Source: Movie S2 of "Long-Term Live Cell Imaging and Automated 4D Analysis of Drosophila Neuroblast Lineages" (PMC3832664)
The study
The authors dissociate brains of third-instar Drosophila larvae with enzymes and gentle pipetting, plate the cells on poly-L-lysine-coated glass-bottom dishes, and film neuroblasts (neural stem cells) and their progeny for many hours. They compare two kinds of neuroblast, type I and type II, using nuclear markers and image analysis.

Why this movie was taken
It is the example of a type I lineage in primary culture. Nuclear GFP (UAS-stinger::GFP) is driven by ase-Gal4 and shown in grey. GFP marks the nucleus; when the nuclear envelope breaks down it spreads through the whole cell and the signal weakens. Single panel. According to the methods, spinning-disc confocal stacks (1 µm steps, about 40 µm deep) were taken every 3 min, deconvolved and shown as maximum intensity projections. There are 300 frames; the printed clock runs from 0 to 14 h 57 min. Scale bar 5 µm. No mutant or drug treatment is mentioned.

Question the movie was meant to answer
Do a type I neuroblast and its progeny divide in culture, and if so, when, and how do the daughter cells compare in size?

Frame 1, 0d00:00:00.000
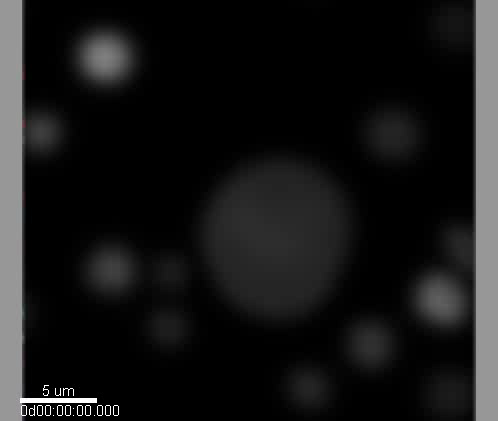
A type I neuroblast from the larval brain works as a stem cell by dividing asymmetrically. In earlier work, the Par complex and aPKC at one pole drive Miranda, Prospero, Brat and Numb to the opposite pole, and an off-centre furrow then separates a large, self-renewed neuroblast from a small ganglion mother cell (GMC). The GMC typically divides once, into two neurons or glia. Type I neuroblasts express Asense, so ase-Gal4 drives nuclear GFP in them, and their progeny carry or inherit it. The culture tests whether this programme continues without the brain niche, with what timing, and with what daughter sizes.

The neuroblast is probably already in mitosis. Its GFP is dim and even across a rounded body about 10–11 µm wide, which suits a whole neuroblast better than its nucleus and suggests that the envelope has broken down and released the reporter into the cytoplasm. It shows no furrow, so it has probably not reached cytokinesis; a weakly labelled, swollen interphase nucleus is the alternative, which the next frames should settle. The surrounding cells keep GFP in compact nuclei of roughly 3–4 µm, as expected for interphase GMCs or neurons. Their varied brightness probably reflects differing expression, inheritance or depth, and their parentage is unknown.

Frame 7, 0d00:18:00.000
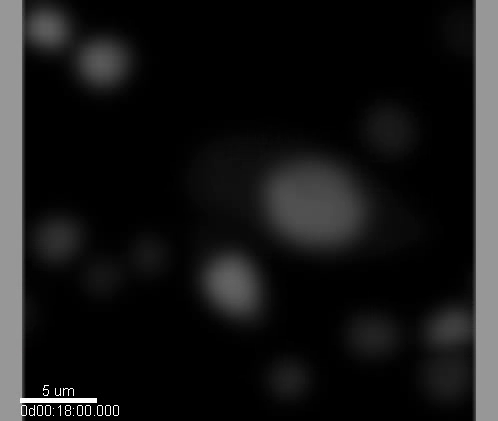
The neuroblast completes an asymmetric division and both daughters rebuild their nuclei, which confirms that it was in mitosis at the start. By 3 min it has pinched off a bud about 4–5 µm wide from a remaining body of about 9–10 µm. So chromosome segregation and furrowing took less than one 3-min interval, and the cell was probably near anaphase onset at time zero.

As the nuclear envelopes re-form, import pulls stinger::GFP out of the cytoplasm. The presumptive GMC concentrates it first, clearly by 6–9 min, while the neuroblast shows only a faint central haze at 6 min and a distinct nucleus at 9 min. The smaller cell probably has less cytoplasm to clear. The neuroblast nucleus then brightens and swells to about 6–7 µm by 18 min as its cytoplasm dims, against roughly 4–5 µm in the GMC.

The neuroblast's faint cytoplasm also stretches out on both sides of the nucleus, probably as mitotic rounding relaxes. The two daughters stay side by side.

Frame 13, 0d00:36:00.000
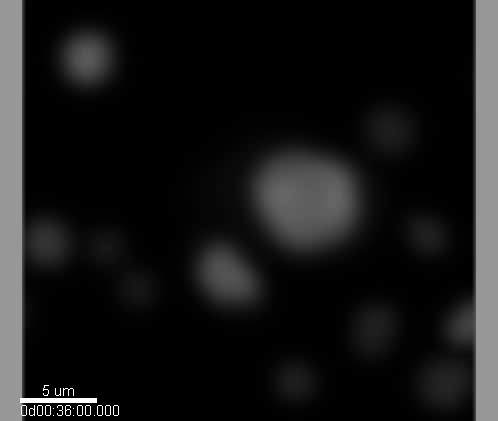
The neuroblast has settled into interphase and finishes returning its reporter to the nucleus. The cytoplasmic GFP still visible on both sides at 18 min fades almost completely by 36 min, while the nucleus brightens and rounds out to about 7–7.5 µm. Continued import through the rebuilt envelope explains the fading cytoplasm, and new synthesis from active ase-Gal4 could add to the nuclear gain. A slightly dimmer patch inside the nucleus at 36 min may be a re-forming nucleolus, but it is too faint to be sure.

The GMC nucleus stays compact, about 4–5 µm along its longer axis, and its early brightness lead is lost: the neuroblast now equals or slightly exceeds it. The GMC probably has mainly inherited GFP diluting in its nucleus, with little new synthesis, though a change in depth could contribute. The nuclear size difference is thus maintained after division.

Neither daughter re-enters mitosis, and they stay adjacent while loosely attached neighbours drift.

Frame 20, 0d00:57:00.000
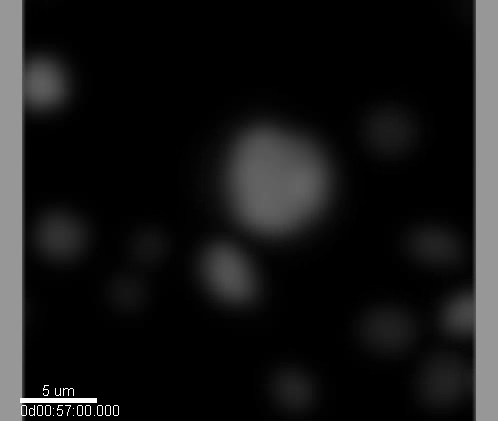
The neuroblast stays in interphase, with its envelope intact and its reporter held inside the nucleus. By now it is nearly an hour past division. Larval neuroblasts in other studies usually cycle in roughly one to two hours, so it is probably growing and replicating DNA for its next division, though this nuclear marker cannot show S phase.

The nucleus keeps changing outline within single 3-min intervals, from flat-topped with two corners at 39 min to squarish at 48, oval at 54 and rounded with a shoulder at 57. Its mean diameter stays near 6.5 µm throughout, so no clear growth stands out from these changes. Cytoskeletal forces, perhaps from the interphase centrosome's microtubules, may be pushing on a pliable envelope; rotation of an irregular nucleus could look similar. A faint darker centre at 48–51 min modestly supports the nucleolus suggested earlier.

The GMC nucleus remains compact, about 3.5–4 µm long, and close to the neuroblast, with no sign of mitosis.

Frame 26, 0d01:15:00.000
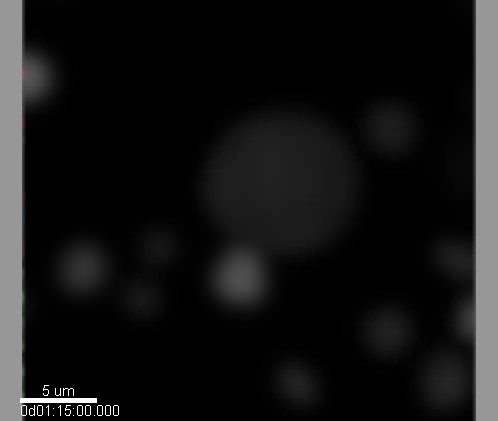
The neuroblast enters a second mitosis, so its self-renewing cycle continues outside the brain. Its reporter is still held in a nucleus about 6.5 µm in mean diameter at 1:09, but by 1:12 it fills a rounded cell of about 9–9.5 µm at roughly a third of the brightness. Spreading from nucleus to whole cell expands the volume about threefold, so dilution can explain most of the dimming. CDK1–cyclin B probably drives this by dismantling the nuclear pores, so import no longer confines the GFP. The envelope need not vanish: in other larval neuroblasts the pores disassemble and the diffusion barrier fails, while a lamina and a fenestrated envelope persist through mitosis (PMC8491657).

Interphase therefore lasted about an hour from nuclear reassembly to loss of the nuclear barrier. At 1:15 the cell is still round and unfurrowed, so it is probably in prometaphase or metaphase, much as at time zero. It has regained nearly its starting size, suggesting growth replaced the volume given to the GMC.

The GMC keeps a compact, intact nucleus of about 3–4 µm against the neuroblast's surface. The sisters' cycles have therefore diverged: the GMC remains in interphase or has left the cycle.

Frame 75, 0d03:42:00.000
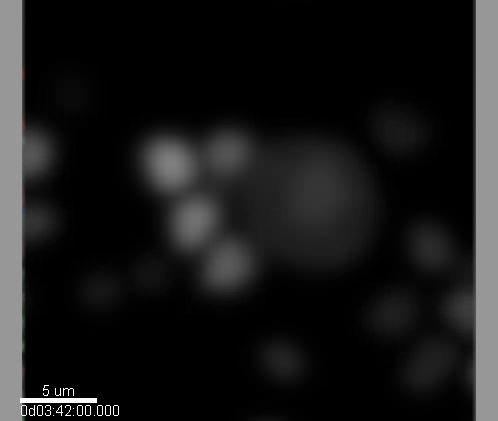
The neuroblast repeats its asymmetric division on a regular cycle of roughly 70 min, and its GMCs build up beside it. It furrows for the second time at 1:18, and the new GMC re-concentrates its reporter from 1:21, again before the neuroblast. It loses nuclear confinement again at 2:21, elongates toward its earlier daughters at 2:27, and a third GMC stands apart by 2:30. The neuroblast then rebuilds its nucleus, stays in interphase for under an hour, releases its reporter at 3:30, furrows at 3:36, and has a fourth GMC by 3:39–3:42. At 3:42 the faint haze in its cytoplasm is a nucleus just beginning to import GFP, and the dimmer small nucleus touching it is the newest GMC.

The neuroblast rounds up to about 9–9.7 µm at each of these mitoses, so growth nearly keeps pace with what it gives away. Each new GMC appears beside the previous one, so the GMCs line up on one side, suggesting an inherited polarity axis. In other studies, the apical centrosome and contact with the last-born GMC both help preserve it (PMC6138640).

Four small nuclei match four neuroblast divisions, so no GMC has divided yet, including the oldest at about 3.6 h.

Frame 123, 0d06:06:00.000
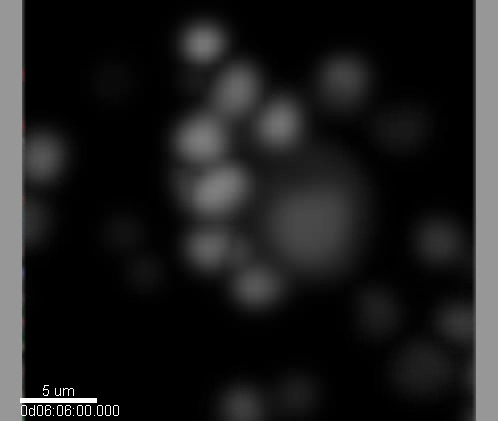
The lineage now reaches its second step, as the two oldest GMCs divide while the neuroblast keeps its rhythm. The first-born GMC releases its reporter at about 3:57, swells to a dim round body, stretches by 4:06, and leaves two small nuclei that brighten from 4:15. That is about four hours after its birth at 0:03. The next oldest, born at 1:18, follows the same course: it dims at 5:18–5:21, elongates by 5:27 and forms two small nuclei from 5:30. Both pairs are similar in size, as expected for terminal GMC divisions into presumptive neurons. The younger GMCs keep compact nuclei, so division appears to follow each GMC's age rather than a signal shared by all.

The neuroblast completes a fifth and a sixth asymmetric division. It releases its reporter at 4:39 and furrows at 4:45; it starts to release it again at 5:48 and furrows at 5:57. By 6:06 a compact new GMC nucleus of about 3–3.5 µm lies near a dimmer, still-importing neuroblast nucleus of about 5.5 µm. The cycle is about 70 min, with no clear slowing.

The latest GMCs appear at the same end of the cluster, suggesting that the polarity axis carries over. About eight small nuclei now form an arc around the neuroblast, which matches six births and two GMC divisions, though loose cells also drift in.

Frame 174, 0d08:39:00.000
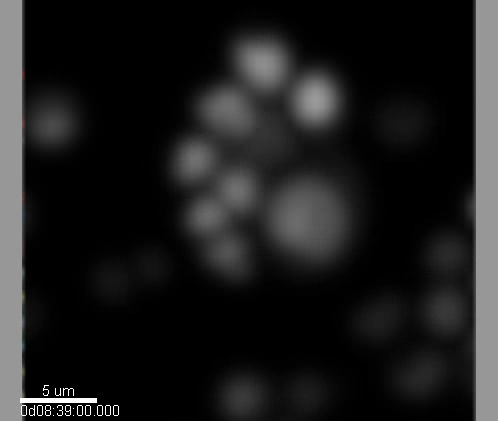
GMCs keep dividing in birth order, each about four hours after it was born, while the neuroblast keeps cycling. The third-born GMC loses its compact nucleus at about 6:12, persists as a dim body, and splits into two small nuclei by 6:21–6:24. On the outer side of the cluster, the fourth-born GMC, with a compact nucleus of about 4 µm at 7:24, releases its reporter by 7:33 and appears as a dim, elongated body at 7:42. By 7:45–7:51 two small nuclei of roughly 3 µm replace it, and they draw apart and brighten as import resumes. The daughters look similar in size, though one is partly overlapped, as expected for presumptive neurons. The fifth-born GMC has dimmed to a haze beside the neuroblast by 8:36, so it is probably in mitosis at 8:39. A timer running from birth would explain this order, since each GMC lags the one before by roughly one neuroblast cycle.

The neuroblast makes its seventh and eighth divisions, furrowing at 7:09 and by 8:24, with nuclear import under way again by 7:15 and 8:30. The interval is 72–75 min, only slightly longer than before. Its body after division is about 8.1–8.5 µm wide, against about 9.4 µm after the first division, so it is slowly losing volume.

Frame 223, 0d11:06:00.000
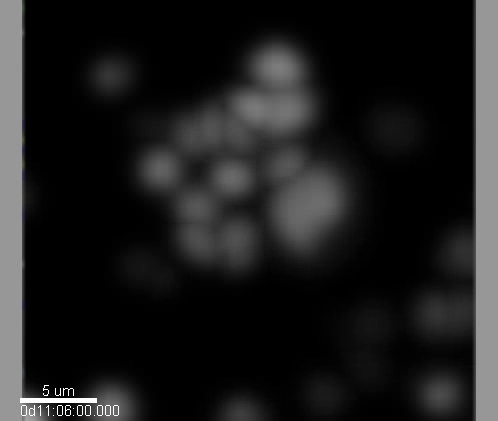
The neuroblast slows sharply and divides only once in this interval. After rebuilding its nucleus from 8:30, it holds the reporter inside it, without a break, until 10:36. It then releases GFP by 10:39, furrows at 10:45 for its ninth division, and is importing again by 10:54. The gap from one loss of the nuclear barrier to the next is about 144 min (8:15 to 10:39), twice the earlier 69–75 min. Its body after division is about 8 µm wide, no smaller than at 8:24, though less than the 9.4 µm after the first division. It has therefore taken two hours to regain the volume it used to regain in one. Slower growth or a longer G1 or G2 would fit; culture, light damage or an approaching exit from the cycle could underlie either.

The GMCs stay on schedule. The fifth-born GMC, a haze at 8:39, yields two small nuclei by 8:48–8:54. The sixth-born releases its reporter at 9:36–9:39, elongates at 9:45 and separates into two dim bodies at 9:48, which become distinct nuclei by 9:57–10:00. Both divide about four hours after birth. The seventh and eighth remain as two bright, compact nuclei, and the newest GMC brightens beside them from 10:57.

Nine births and six GMC divisions predict 15 small nuclei; fewer can be resolved because they overlap.

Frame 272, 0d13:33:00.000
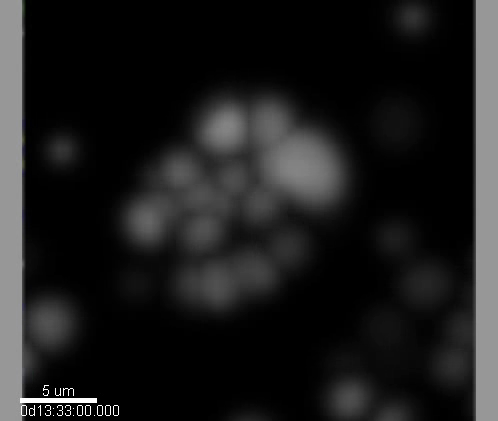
The neuroblast has stopped dividing for now, while the lineage grows only through its GMCs. From its nuclear rebuilding at about 11:00 to 13:33, its nucleus, roughly 5.5 µm across, changes outline but never releases its reporter. That is more than two and a half hours of unbroken interphase, longer than the doubled cycle before it and far beyond the hour typical earlier. Nutrients, niche signals, light damage or an intrinsic exit from the cycle may be limiting; the movie cannot separate these.

A GMC beside the neuroblast does divide. Its nucleus is intact at 12:54, its reporter disperses at 12:57–13:00 to a dim haze that lasts to about 13:12, and two small nuclei of similar size, about 2–2.5 µm, stand in its place by 13:33. It is probably the seventh- or eighth-born, so it waited roughly 4.7 to 6 h, longer than the four hours of the first six GMCs. No GMC had divided since about 9:48. The GMCs may therefore be slowing along with the neuroblast, which would favour a cause they share, such as the culture or the light, over one confined to the stem cell. Two brighter, compact neighbours of about 3.5 µm remain undivided, the other older GMC and the one born at 10:45.

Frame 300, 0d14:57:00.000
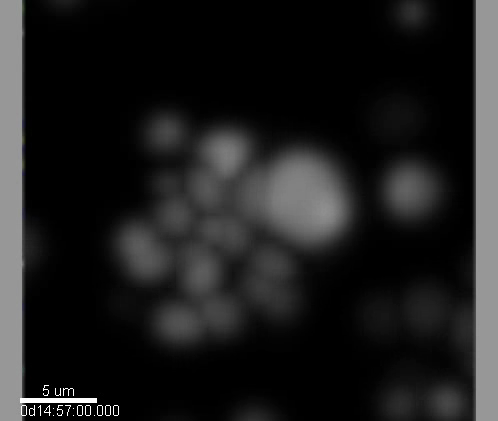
The neuroblast stays paused in interphase to the end, about four hours after its ninth division, against a cycle of about 70 min earlier. Its nucleus never releases its reporter in this time. It reshapes and slowly enlarges, from about 5.4 µm around noon of this pause to about 6 µm at the end, so the cell may still be growing toward a division. It remains the brightest of the lineage, as continued ase-Gal4 activity would predict, so it has not obviously lost its neuroblast identity. A long G1 or G2, quiescence or culture stress cannot be told apart.

No GMC clearly divides. The GMC touching the neuroblast fades to a broad haze by 14:54–14:57, which could be envelope breakdown or slipping beneath its neighbour. The brightest GMC only changes shape, and a dim nucleus emerging beside it was probably hidden before.

The lineage ends as one large neuroblast with roughly 16 small nuclei, mostly 2.5–3.5 µm, on one side. This fits nine asymmetric divisions plus seven GMC divisions, although overlap and loose cells that drift in leave the count uncertain by one or two.

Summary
A type I neuroblast works as a stem cell: it repeatedly buds off a small GMC, regrows and divides again, while each GMC later divides once more. Here it does so outside the brain. It starts in mitosis and pinches off a GMC by 0:03. It then furrows at about 1:18, 2:27, 3:36, 4:45, 5:57, 7:09 and 8:24, a steady cycle of 69–75 min. The next mitosis takes twice as long: its nucleus stays intact from about 8:36 to 10:36 and it furrows at 10:45. This ninth division is its last here; from about 11:00 to 14:57 it never releases its nuclear reporter.

GMCs accumulate on one side. The first six divide in birth order, each about four hours after birth: near 4:06, 5:30, 6:21, 7:43, 8:46 and 9:48. A seventh GMC division follows at 12:57–13:12. The lineage ends as one neuroblast with roughly 16 small nuclei, which fits nine births and seven GMC divisions, although nuclei overlap and loose cells drift in.

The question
Yes: the neuroblast divides nine times, and at least seven GMCs divide. The first division (0:00–0:18) shows the size difference best: a body of about 9.4 µm beside a bud of 4–5 µm, roughly a tenfold difference in volume if both are spheres. Nuclei remain unequal, about 6.5 µm against 3.5–4 µm long at 0:57.

GMCs give two similar small nuclei, seen clearly at 3:57–4:15, 5:18–5:39, 7:33–7:51 and 9:36–10:00. A nuclear marker does not show these daughters' whole-cell sizes or their fate. The first six GMC cycles last about 3.9–4.2 h, more than three neuroblast cycles.

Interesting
1. The neuroblast slows abruptly: seven cycles of 69–75 min, then one of about 144 min, then more than four hours without mitosis. Its body after division falls from about 9.4 to 8 µm, a volume loss of roughly 40%, but mostly before the slowing. The late GMCs also wait longer than four hours, so culture or light may affect the whole lineage; neuroblast quiescence is the alternative. I am sure of the slowing, but not of its cause. Test with a FUCCI reporter, added insulin or fat body extract, and lower light.

2. The GMC concentrates its reporter before the neuroblast does, in the first division (0:06–0:09) and again at about 1:21, 2:33, 3:45 and 6:03. Less cytoplasm to clear could explain this, or the two envelopes may rebuild differently: in other neuroblasts, pore proteins return unequally to the sibling nuclei (PMC8491657). I am fairly sure of the order. Test with nuclear pore and lamin markers, in dividing neuroblasts made to split equally.

3. New GMCs keep appearing beside the previous one, without a niche. In whole brains, ablating the last-born GMC disturbs the axis, and centrosomes and microtubules contribute too (PMC6138640). This lineage fits either cue. I am moderately sure, since the cluster may rotate and projection flattens it. Test by tracking centrosomes in 3D and ablating the newest GMC in isolated lineages.

